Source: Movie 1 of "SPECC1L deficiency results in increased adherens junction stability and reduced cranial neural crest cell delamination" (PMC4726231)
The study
The authors ask what SPECC1L, a protein associated with microtubules and actin and mutated in some patients with facial clefts, does in cells and in craniofacial development. They use cultured human U2OS osteosarcoma cells with stable SPECC1L knockdown (transcript and protein moderately reduced, by 60-70%) and gene-trap mouse embryos.

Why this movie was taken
It is part of the basic description of the knockdown cell line in crowded culture. Equal numbers of cells were plated in 35 mm dishes. Left panel: control U2OS cells; right panel: SPECC1L-knockdown U2OS cells. Imaging is phase contrast with a 10x objective, with no fluorescent marker, at 37 °C and 5% CO2. Images were collected every 10 min; the full recordings lasted seven days, and this clip has 200 frames, with a printed clock running from 0.0 to 33.2 h. The paper does not say what moment after plating 0.0 h is. Scale bar 100 µm.

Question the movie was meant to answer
How do the shape and arrangement of control and SPECC1L-knockdown cells compare over time at high cell density?

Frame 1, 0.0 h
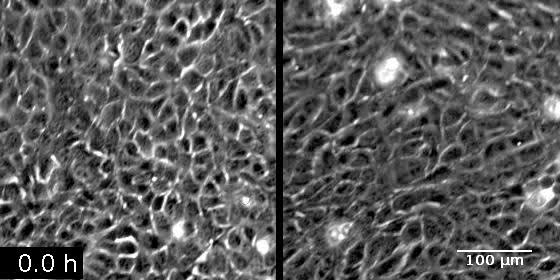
Cells in two separate confluent sheets of human U2OS osteosarcoma cells, one control and one with SPECC1L reduced by 60-70%, are competing with their neighbours for space. In a crowded sheet, each cell's outline reflects a balance between actomyosin tension in its cortex, adhesion to neighbours and substrate, and pressure from continuing division. Microtubules help set its long axis. SPECC1L associates with both actin and microtubules, so the experiment asks whether partial loss shifts that balance as crowding persists.

Both sheets are already packed, with almost no bare substrate. Control cells are mostly compact and polygonal, roughly 20-30 µm across, with short phase-bright borders and no single dominant direction. Many knockdown cells are longer and narrower, and neighbours lie roughly parallel over several cell lengths, although rounder cells remain among them. In the close-up, long curved borders run alongside or across one another, suggesting that some cells partly overlap; phase contrast alone cannot confirm layering or show junctions.

The bright, rounded bodies in both sheets are probably dividing, dying or loosely attached cells, and the larger ones on the knockdown side look like clumps. The shape difference therefore predates this clip. Whether it reflects cytoskeletal change, local density or collective alignment cannot be settled from one frame.

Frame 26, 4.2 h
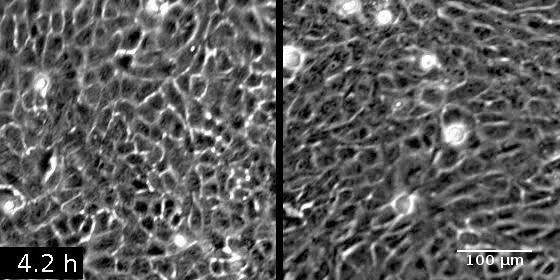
Knockdown cells divide within the packed sheet from the first hour, and the sheet closes over them while neighbours keep their rough alignment. In the lower sheet, cells that are flat at 0.8 h round up by 1.0 h. One is two-lobed at 1.3 h and two small dark cells at 1.5 h; a sphere to its left splits at 1.2 h and leaves two dark cells by 1.8 h. A bright clump between them flattens by 2.7 h, so it was probably rounded or dividing cells rather than floating material. Higher up, another cell rounds at 3.2 h, and two small dark cells, probably its daughters, lie side by side there by 4.2 h. Cortical contraction and reduced adhesion probably drive the rounding, so this partial SPECC1L loss does not prevent rounding, division or re-spreading.

The long curved cell below the centre loses its bright edge within about 2 h, and its surroundings are rearranged, yet neighbouring cells still lie in roughly parallel streams with patches of rounder cells between them. Control borders also remodel, but the cells stay mostly compact and polygonal. Alignment that outlasts individual contacts suggests that neighbours steer one another, probably through contact guidance and cortical tension; how SPECC1L loss would favour this is not visible here. The shape difference shows no clear increase.

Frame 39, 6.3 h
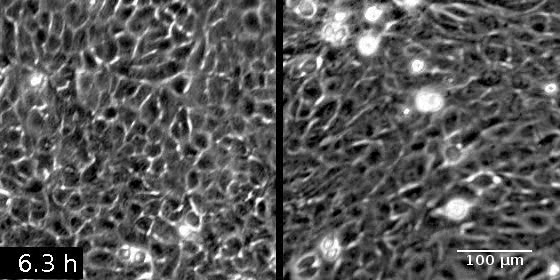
Cells in both sheets are still entering division despite the crowding, and the knockdown cells fit back into an aligned sheet within about half an hour of it. A bright, rounded knockdown cell right of centre shows a line across its middle at 4.8 h, probably the cleavage furrow. By 5.3 h it has given way to a flattened spindle-shaped cell lying roughly along its neighbours' axis. A second cell farther up changes similarly. The ring-edged cell seen at 4.2 h has become a bright sphere by 5.3 h and looks two-lobed at 6.3 h, which strengthens the mitotic reading of such cells. Chromosomes are not visible, so the stages remain inferred.

This suggests that partial SPECC1L loss does not block rounding or re-spreading. Flattening daughters probably take their axis from the surrounding stream.

Control cells also round up, with a paired rounded body at the lower edge by 6.3 h. After rounded cells flatten in the upper sheet, a small group there lies elongated in parallel, so local alignment is not exclusive to knockdown. The overall contrast persists without clear strengthening.

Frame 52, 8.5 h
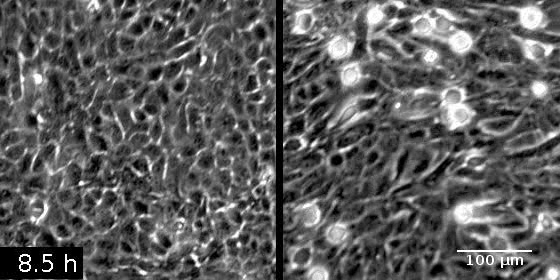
More knockdown cells are now rounding up and re-spreading, so the stream is being rebuilt continually as cells leave it and return. One ring-edged cell seen at 7.0 h is a bright sphere by 7.8 h, elongates by 8.2 h and is a flattened spindle by 8.5 h, a sequence and pace that fit mitosis. The large central rounded body also flattens between 7.3 and 8.5 h, ending long and roughly parallel to its neighbours. Loss of SPECC1L at this level therefore still permits fast re-spreading.

Not every cell obeys the stream. Near the top, a rounded cell stretches from 6.7 h, and a straight, narrow strip crossing the local alignment occupies its place by 7.8 h, probably its flattened progeny. This weakens my earlier guess that neighbours alone set the axis; division orientation or available space may contribute.

Control cells also round, but fewer bright bodies remain at 8.5 h and the sheet stays mostly compact. The knockdown excess could reflect clustered divisions, slower rounding or weaker attachment.

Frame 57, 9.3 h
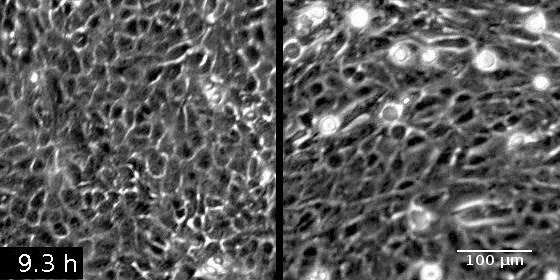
Knockdown cells complete division within the crowded sheet, and one pair of daughters can be followed closely. Right of centre, a long cell with a bright outline at 8.5 h pulls in to a cup-shaped body by 8.7 h, is two-lobed at 9.0 h and has become two small, flattening cells side by side by 9.2-9.3 h. Its daughters lie close to the neighbours' axis. Cortical contraction and reduced adhesion probably drive the rounding, and cytokinesis and re-adhesion the rest. Cells with 60-70% less SPECC1L can therefore finish these steps in under an hour.

The central rounded pair also breaks into lobes and flattens, leaving short oval cells among their neighbours. New cells round as these finish, so bright bodies stay about twice as numerous as in the control sheet. Clustered division explains part of that excess, though some bodies stay bright throughout.

Much of the central knockdown sheet now looks more compact, while long cells remain around it, so elongation is not uniform and probably lapses after division. Control cells also round up and flatten within the interval, and their sheet remains polygonal.

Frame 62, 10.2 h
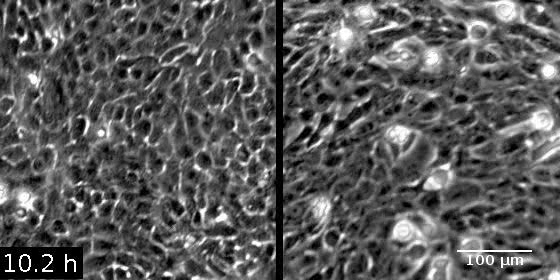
Knockdown cells keep dividing and rejoining the crowded sheet, but one is now spreading broadly instead of forming a spindle. Near the centre, a smooth, fan-shaped cell about 60 µm across widens from 9.5 to 10.0 h, with rounded, bright bodies at its upper edge. It occupies ground where small polygonal outlines were visible at 9.3 h, so it has probably spread over or under neighbours, or pushed them aside. That favours the overlap suspected earlier, though phase contrast cannot show layering. Broad actin-driven protrusion is a likely cause, and it shows that reduced SPECC1L does not force every cell to elongate.

Below it, a cup-shaped cell is a sphere by 9.7 h, breaks into lobes by 9.8 h and is two rounded bodies by 10.0 h, probably daughters. To the right of the fan-shaped cell's base, another cell turns bright and angular between 10.0 and 10.2 h, suggesting rapid contraction or partial detachment.

Aligned streams persist around this remodelling. Control cells round and flatten too, yet their sheet remains compact.

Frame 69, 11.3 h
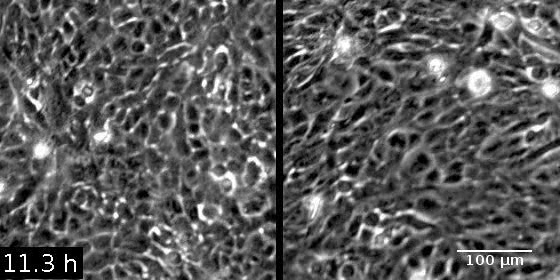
Knockdown cells finish a cluster of divisions and the sheet closes over them, while rounding picks up in the control sheet. The angular cell beside the fan-shaped one rounds by 10.3 h, is two-lobed by 10.5 h and lies as two small, flattened cells by 11.2-11.3 h. It was therefore probably dividing, rather than partially detaching as I suggested. The fan-shaped cell's broad spread was temporary: between 10.3 and 11.0 h its smooth margin draws in to a broad oval cell with a dark centre, while the lobed body at its upper edge darkens into small cells beside it. The fan probably retracted as those neighbours re-spread and took back space.

Higher up, another knockdown cell goes from flat at 11.0 h to a bright-edged, pointed outline at 11.2 h and a sphere at 11.3 h. Cortical contraction probably pulls it off its remaining adhesions, so rounding itself looks fast despite reduced SPECC1L.

Control cells round and re-flatten in several places, weakening the idea of a lasting knockdown excess. A few knockdown bodies stay bright throughout, more consistent with dead or loosely attached cells. Knockdown streams still surround the oval cells, and most control cells remain compact.

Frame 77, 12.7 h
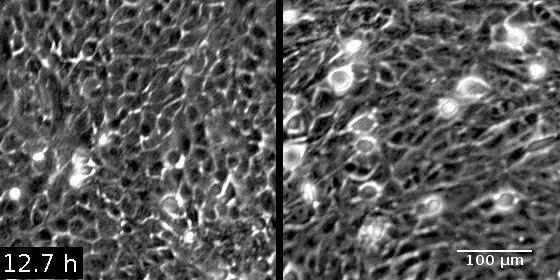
Knockdown cells enter another burst of rounding, while compact bright bodies begin to persist on the control sheet. The dark oval cell below the knockdown centre gains a bright, angular edge by 11.8 h, is a sphere at 12.0 h and is indented by 12.5 h, probably at cytokinesis. Farther left, a ring-edged cell at 11.5 h becomes two small rounded bodies by 11.8 h, probably daughters, which lose most of their brightness by 12.0-12.2 h. Several other ring-edged cells appear nearby by 12.7 h, so the knockdown excess I had played down returns in bursts.

The cell that rounded at 11.3 h stays spherical until 12.0 h, then becomes pointed without a visible daughter pair. It may be re-attaching, or dividing out of view; rounding alone does not prove mitosis.

A smooth, wedge-shaped spread briefly reappears near the centre at 12.0-12.2 h, suggesting that broad protrusion recurs. Knockdown streams persist around all this. In the control sheet, some bright-edged cells flatten, but compact bodies that stay bright without spreading rise from about two to about seven, so dying or detached cells have probably begun to gather there. Most of their neighbours stay compact.

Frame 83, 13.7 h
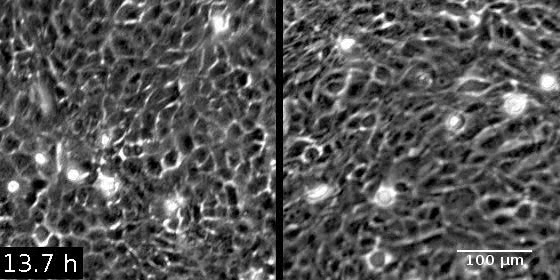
The burst of rounding in the knockdown sheet resolves mostly as division, supporting clustered mitoses over widespread loss of attachment. Left of centre, an angular, bright-edged cell rounds by 12.8 h, becomes two bodies side by side at 13.0 h and dims as they re-spread, leaving two small oval cells by 13.7 h. A ring-edged neighbour just below leaves two small dark cells by 13.0 h, probably daughters, and two-part bodies elsewhere in the sheet flatten at a similar pace. The large sphere higher up flattens into a pointed cell by 13.2-13.3 h, but no daughter pair is clear.

Rounding then restarts: a dark cell gains angular bright edges at 13.3 h and is a sphere by 13.5 h, so cortical contraction remains fast despite reduced SPECC1L. Compact cells now occupy the area of recent divisions, while streams persist to the right, consistent with elongation lapsing after mitosis. Control cells also form two-lobed pairs and re-flatten into a mostly polygonal sheet, so the knockdown excess has again largely gone.

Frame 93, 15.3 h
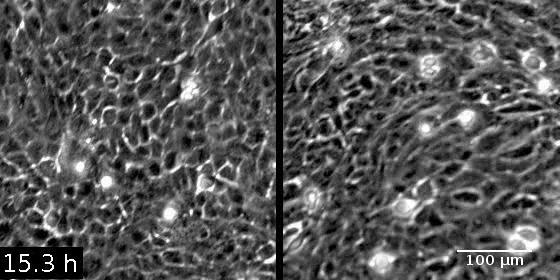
Knockdown cells leave the rounded state by different routes in this interval: several divide, and at least one looks like death. Right of centre, a bright cell turns irregular by 14.0 h, is a compact sphere beside a granular mass at 14.5 h, and remains as two small, intensely bright bodies that separate without flattening by 15.3 h. This fits apoptotic fragmentation better than cytokinesis, though daughters perched on the sheet are possible.

Its larger neighbour, a sphere at 13.7 h, instead re-spreads by 14.2-14.5 h into a narrow cell parallel to the stream, so elongation can return within an hour. A new sphere below flattens into an aligned oval by 15.0 h, without a clear daughter pair. Higher up, three cells split at 15.0-15.3 h; two daughter pairs lie along the neighbours' axis and one almost at right angles to it, so the stream does not fix the division axis. The stream itself forms a broad arc around the centre.

In the control sheet, a rounded cell flattens and then becomes part of a long, thin diagonal strand, so marked elongation does not require SPECC1L loss. Most of its neighbours stay polygonal, and a speckled cluster there may also mark cell death.

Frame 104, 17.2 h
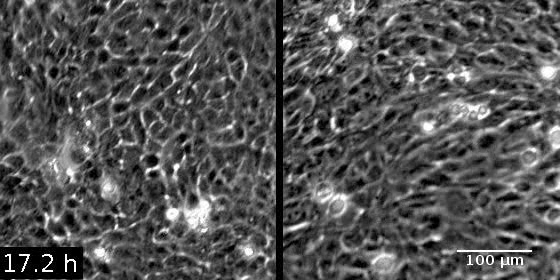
The larger of the two bright knockdown bodies is now breaking apart, which makes death much likelier than division. Both stay compact and unspread until 16.5 h. The larger then gains a vesicle-like bulge by 16.8 h and is a chain of small ring-edged blebs by 17.2 h, probably late apoptosis or secondary lysis.

Knockdown cells nearby still divide quickly. An upper cell with bright, pointed edges at 15.7 h is two-lobed by 16.0 h and leaves small dark cells by 16.3 h. Beside the dying pair, another cell splits across the stream at 15.8 h, yet its two daughters flatten side by side and parallel to it by 16.0 h, so alignment can recover at once after an off-axis division. A sphere below the dying pair breaks up by 16.3 h and its place merges into the sheet. The stream now runs more continuously across the centre and right, where broader oval cells lay earlier, probably because post-mitotic cells re-elongate along neighbours.

Control cells probably die too: bright granular bodies gather in the lower sheet by 17.2 h, so death does not look specific to knockdown. The speckled control cluster I suspected of dying disappears by 15.7 h, so its fate is unresolved. The diagonal strand breaks up into ordinary borders.

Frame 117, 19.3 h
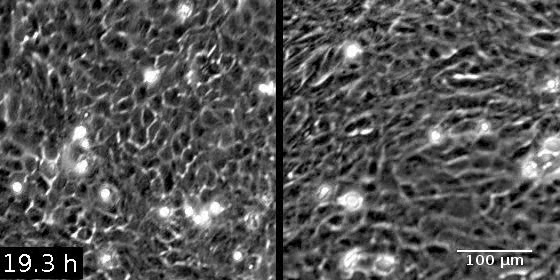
The knockdown sheet keeps its alignment through another wave of division, while small, compact bright bodies that look like dying cells or debris accumulate mainly in the control. To the right, a ring-edged knockdown cell at 17.2 h becomes angular at 17.5 h and two parallel bodies by 17.8 h, and has merged into the sheet by 18.3 h. Near the top, a sphere at 18.7 h flattens by 19.3 h into narrow profiles along the stream, probably daughters, and a ring-edged cell at the left splits along the stream at 18.8 h. A teardrop-shaped cell at 18.0-18.7 h keeps a tail that stands more steeply than the streams beside it, splits at 18.8 h and leaves two dark cells in line with that tail by 19.0 h. Its own former axis or last attachment may therefore set division where streams meet.

The blebbed chain disappears by 17.5 h, leaving two bright bodies that never re-spread, consistent with dead remnants over an intact sheet.

In the control, the granular cluster resolves into separate small bodies by 19.3 h, and others appear from 18.7 h. Most control cells stay polygonal, apart from an elongated upper-left patch, while knockdown streams now cross most of their field.

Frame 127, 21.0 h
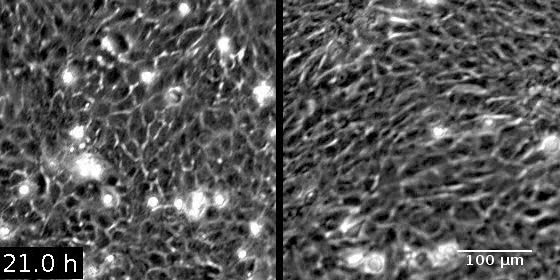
Dying or detached material keeps building up on the control sheet while the knockdown sheet tightens its alignment. To the left in the control, the lower of two compact bodies enlarges by 20.2 h, is a granular mass about 40 µm across by 20.5 h and looks more diffuse by 21.0 h. This could be secondary lysis of a dead cell, or fragments and floating cells collecting there. The clump lower down also turns granular. The cells beneath remain packed, and several borders above it keep their neighbours throughout, so the sheet holds. A star-shaped bright patch between small dark control cells at 19.7 h resolves into ordinary borders within an hour, probably brief contraction or re-spreading.

Knockdown cells still leave and rejoin the stream: a bright pair left of centre flattens by 19.7 h, and bright slender cells above flatten along the stream by 20.2 h. Long, narrow cells now form a nearly continuous arc, and a cell lying across it becomes indistinct. Control cells align locally along a diagonal toward the upper right, but most stay polygonal.

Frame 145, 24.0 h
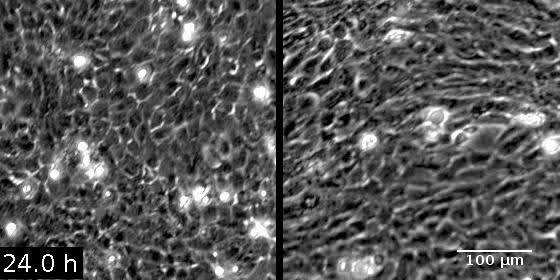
Knockdown cells keep their aligned arc while dividing, and compact bright bodies that do not re-spread now gather there too, although the control still carries more (about 15 against 6). A large granular body appears left of centre within 10 min, by 21.3 h, just as that field briefly shifts and loses focus. It shrinks to a small, bright-ringed body by 24.0 h without flattening. Material settling after a disturbance is more likely than a cell dying in place, though either is possible. By contrast, a flat cell below the centre rounds at 21.8 h, is lobed by 22.3 h, becomes small, angular cells by 22.5 h and merges into the sheet by 23.0 h, as division would predict.

Right of centre, a smooth, broad cell with a bright curved margin spreads between 23.0 and 24.0 h, beside rounded bodies. This echoes the earlier fan-shaped cells and suggests recurrent broad protrusion, possibly over neighbours.

In the control, the large granular mass separates into compact bodies by 24.0 h, fitting a loose cluster of dead cells or fragments better than continued build-up. Its underlying sheet stays mostly polygonal and the diagonal alignment fades, while knockdown streams persist.

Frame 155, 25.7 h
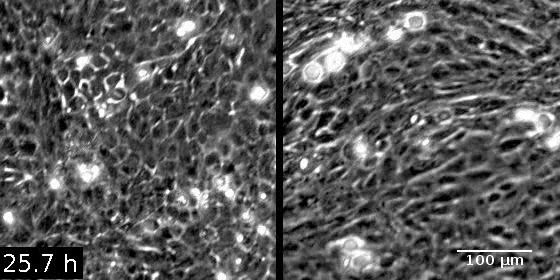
Knockdown cells go through another burst of division, and one row of cells divides in line with the stream. The ring-edged sphere near the centre persists until 24.5 h, when a second cell rounds up next to it along the arc. The first then splits at 24.7-24.8 h, leaving one daughter already flat and dark and the other still round, roughly in line with the neighbours. The second breaks into small bodies along the arc at 25.0-25.2 h, and dark ovals lie there by 25.3 h. Alignment may be passed on at cytokinesis, probably through spindle orientation or confinement. To the right, two rounded cells resolve into small dark cells by 25.7 h. Farther left, long bright-edged cells give way to a chain of spheres within about 20 min of 25.3 h, showing fast retraction; their fate is not yet visible.

The broad smooth spread at 24.0 h fades by about 24.5 h, again transient. A compact bright body beside the dividing cells never re-spreads, consistent with a dead fragment.

Control cells develop a patch of small, bright-bordered polygons by 25.7 h, perhaps local contraction loosening contacts. A long strand reappears nearby, but the sheet stays mostly polygonal.

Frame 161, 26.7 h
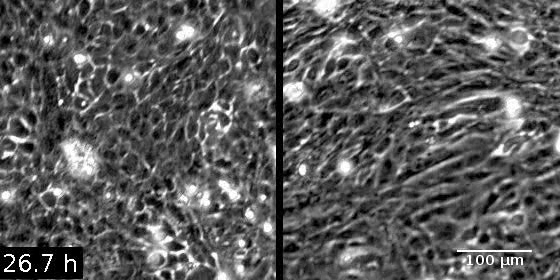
Knockdown cells complete a nearly synchronous cluster of divisions, which settles the fate of the chain of spheres I left open. At the upper left, the ring-edged spheres are lobed by 26.0 h, form a row of small round bodies by 26.2 h and are dark, flattening ovals by 26.3-26.5 h, so the earlier retraction was mitotic rounding. The daughters begin short and angular, again suggesting that elongation has to be rebuilt after division. On the right, a sphere at 26.0 h flattens by 26.7 h, while long, smooth-edged cells stretch along the arc beside a compact bright body. The small bright pair at the centre breaks into a row of beads by 26.2 h that never spread, probably apoptotic fragmentation.

In the control, the granular mass enlarges to about 50 µm, by lysis or gathering debris. Its bright-bordered polygon patch largely fades while similar patches appear lower down and to the right, so any loosening of contacts is local and reversible. Most control cells stay polygonal.

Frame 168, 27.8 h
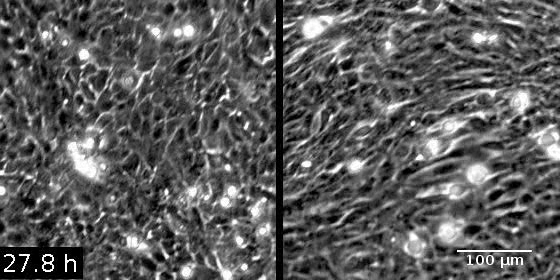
Knockdown cells start another wave of rounding straight out of the aligned stream, and several stay tethered along its axis. Right of centre, ground still covered by flat, parallel cells at 27.5 h holds a large bright body with a tail along the stream at 27.7 h and a sphere by 27.8 h; a cell just below brightens with a similar tail. In other cells, retraction fibres left at old adhesions have been proposed to orient the spindle, although crosstalk between spindle and cortex can align it with the interphase cell axis without them (PMC7521479). Either route could carry the stream's axis into division, though no fibres are resolved here. Two ring-edged cells with pointed, stream-aligned ends at 27.3 h become irregular by 27.7 h, their outcome unclear.

Farther left, a pointed cell at 27.0 h is a sphere at 27.3 h, shrinks and breaks up by 27.5 h and rejoins the sheet by 27.8 h, probably after dividing.

In the control, bright-bordered patches fade, again reversible. The granular mass resolves into brighter, compact bodies but keeps its size, about 60 by 40 µm, favouring clustered debris over continuing lysis. Central control cells now look narrower along a diagonal, but remain shorter than knockdown cells.

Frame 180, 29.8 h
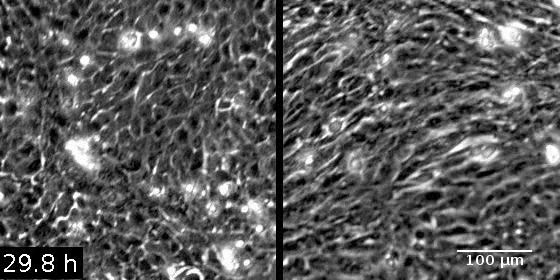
Knockdown cells bring the latest rounding wave back into the stream, and they divide both along it and across it. The large sphere that had been tethered is lobed at 28.2 h, two ring-edged daughters lie end to end roughly along the local axis at 28.5 h, and they are dark ovals between parallel neighbours by 28.8 h. The tailed cell just below splits first, at 28.0 h, with its two lobes oblique to the stream, yet both profiles lie along it by 28.2 h. Alignment can therefore follow from division or be regained straight after it; no tether is seen to set the spindle.

New cells round just as quickly: right of centre, flat cells at 28.8 h give way to a sphere by 29.2 h, and near the top a row of ring-edged cells is joined by bright strands along the stream.

Timing varies. A lower sphere stays bright for over an hour, splits across the stream at 29.5-29.7 h and is two dark cells by 29.8 h, a slower division than most here. An irregular body farther up never flattens, suggesting slow re-spreading or death. A compact body left of centre enlarges and fades, possibly lysing.

Control cells round too, and bright zigzag borders appear at the lower left, perhaps local contraction; most remain polygonal around the persistent granular mass.

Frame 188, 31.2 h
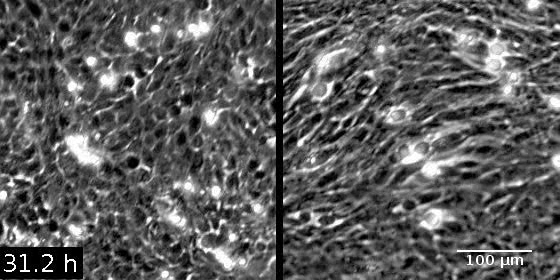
Knockdown cells finish one wave of rounding and start another straight from the stream. The ring-edged cell right of centre flattens by 30.3 h among parallel neighbours. Near the centre, another cell rounds by 30.5 h, and by 31.0-31.2 h a second oval body lies beside it along the local axis; the two could be daughters, or neighbours rounding in turn. Just below, a long cell at 30.7 h gathers into a bright body by 31.0 h, its tail still lying along its neighbours, so cortical contraction probably outpaces release of the last adhesions.

At the upper right, two spheres appear by 31.0 h with a strand trailing from one; they are stacked across the stream, so they may be daughters or separate rounding cells. At the upper left, a broad, smooth-edged spread recurs beside a rounded body, perhaps overlapping neighbours. Two compact bodies separate without flattening, consistent with dying cells.

Control cells also retract into bright angular shapes, one with a tail by 31.0 h, so tethered retraction is not specific to knockdown. Most stay polygonal.

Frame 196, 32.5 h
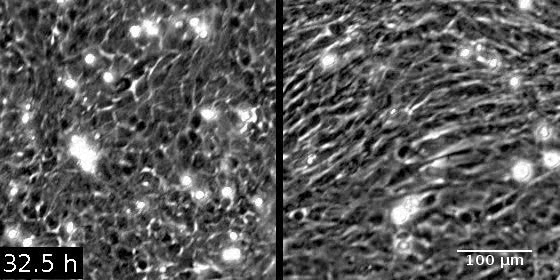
Knockdown cells bring most of the last rounding wave back into the stream within about half an hour. The tethered ring-edged cell near the centre keeps its tail until 31.7 h, splits roughly along the local axis at 31.8 h and is narrow and flattened by 32.0 h. Its partner had already flattened to a dark oval, so the two were probably neighbours rounding in turn rather than daughters. The body below re-spreads into long profiles by 31.7 h without a clear daughter pair. The lower sphere flattens by 31.8 h into a spindle-shaped outline, so elongation can return almost at once.

The stacked upper spheres prove to be two cells dividing separately: the upper is lobed at 31.3 h, the lower at 31.5 h, and small oval cells lie there by 31.8 h. The rounded cell beside the upper-left spread also breaks into lobes at 31.7 h and flattens by 32.0 h, while the spread itself retracts to a compact body that stays bright. Two large bright bodies appear by 32.3 h over recently flat cells; the one on the right, with concentric rings, probably sits above the focal plane, so floating cells are as likely as new rounding.

In the control, the tailed cell draws in to a compact body by 32.0 h and does not re-spread, suggesting detachment or death, while its neighbours stay mostly polygonal.

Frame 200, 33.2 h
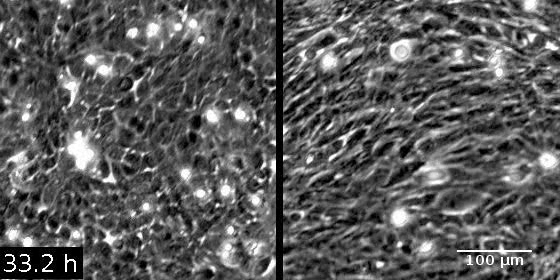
Knockdown cells are still rounding and re-spreading as the clip ends, and the stream holds around them. The right-hand ringed body becomes irregular by 32.8 h and a low, ring-edged oval by 33.2 h, so it was probably a rounded cell re-spreading, more likely than the floating cell I suggested. An oval cell near the centre also gains a bright edge by 32.8 h, with neighbouring borders fanning from it. Near the top, a sphere appears over flat cells by 33.0 h, its fate unknown. The lower bright body loses its granular companion without spreading, and a compact body drifts to the nearby beads, consistent with loosely attached dead material.

Control cells become bright and angular beside the persistent granular mass, probably through local contraction, but most stay polygonal.

Over 33 h, the knockdown sheet extends its alignment through repeated divisions, while control alignment stays local and transient. Altered actin-microtubule coordination could explain this; phase contrast cannot test it.

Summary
A confluent U2OS sheet is a moving balance of cortical tension, adhesion and crowding, repeatedly disturbed when cells round up, divide and re-spread. Both sheets are packed at 0.0 h. Control cells are mostly compact polygons, while many knockdown cells are already longer and lie parallel to neighbours. Knockdown cells round in bursts throughout, and many probable divisions finish within about an hour (1.5, 9.3, 11.3 and 26.7 h), so this partial SPECC1L loss does not block them. Around 9-14 h, recent divisions leave patches of short, oval cells, but the field as a whole stays as aligned as at the start. From about 18 h alignment tightens, and by 27-33 h a broad arc crosses most of the field: the local coherence of border orientation (0 to 1) rises from about 0.34 to 0.42, while the control drifts from 0.25 to 0.22. Some daughters separate along the stream (24.8, 28.5 h) and others across it (15.3, 15.8 h). Control cells also divide and align locally along a diagonal, but most remain polygonal as compact bright bodies, probably dead or detached cells, accumulate from about 12 h. Actin-microtubule coordination may underlie the difference, but neither filament system is visible.

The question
In these two fields, knockdown cells are more elongated and more collectively aligned than controls at high density. The difference is present at 0.0 h, persists through patches of compact cells around 10.2 h, strengthens from about 18 h and is clearest at 26.7-33.2 h, when streams become a continuous arc. Controls stay mostly polygonal, with limited, changing alignment. The movie therefore answers the descriptive question clearly for these fields, but the causal one only partly. It has one field per condition, no rescue, and no proof that local densities stayed equal; border orientation can be measured, but single-cell shapes were not. Possible overlap blurs outlines, and the origin of the difference precedes the clip.

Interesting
1. Division is biased toward the stream but not bound to it. In 29 knockdown divisions picked by eye, daughters separated on average 30-35° from the neighbours' axis, against 45° for random directions, and a few separated nearly across it. After one cross-stream division the daughters still flattened parallel to the stream (15.8-16.0 h), so alignment may be regained as much as inherited. Confidence is moderate for the bias in this field, low for the mechanism, and control divisions were not compared. Label chromosomes and membranes, and compare division angles with neighbour axes in both lines.

2. Compact bright bodies that persist without spreading become more numerous on the control sheet from about 18 h, roughly 16 against 7 in the last hour. Control cells might be extruded or die more under crowding, or debris might settle unevenly. Confidence is moderate for the difference in these fields, low for its cause. Count caspase-reporter and membrane-permeability signals across many fields, with nuclear counts for density.

3. Broad, smooth spreads appear briefly beside rounded knockdown bodies (10.2, 24.0, 31.2 h). They may be cells protruding over or under neighbours, suggesting weaker contact inhibition, or cells filling ground that a rounding neighbour frees; the first one draws back into an oval cell as those neighbours re-spread. Confidence is moderate for transient spreading, low for overlap. Image mosaic-labelled cells by confocal microscopy in both lines, with SPECC1L rescue.

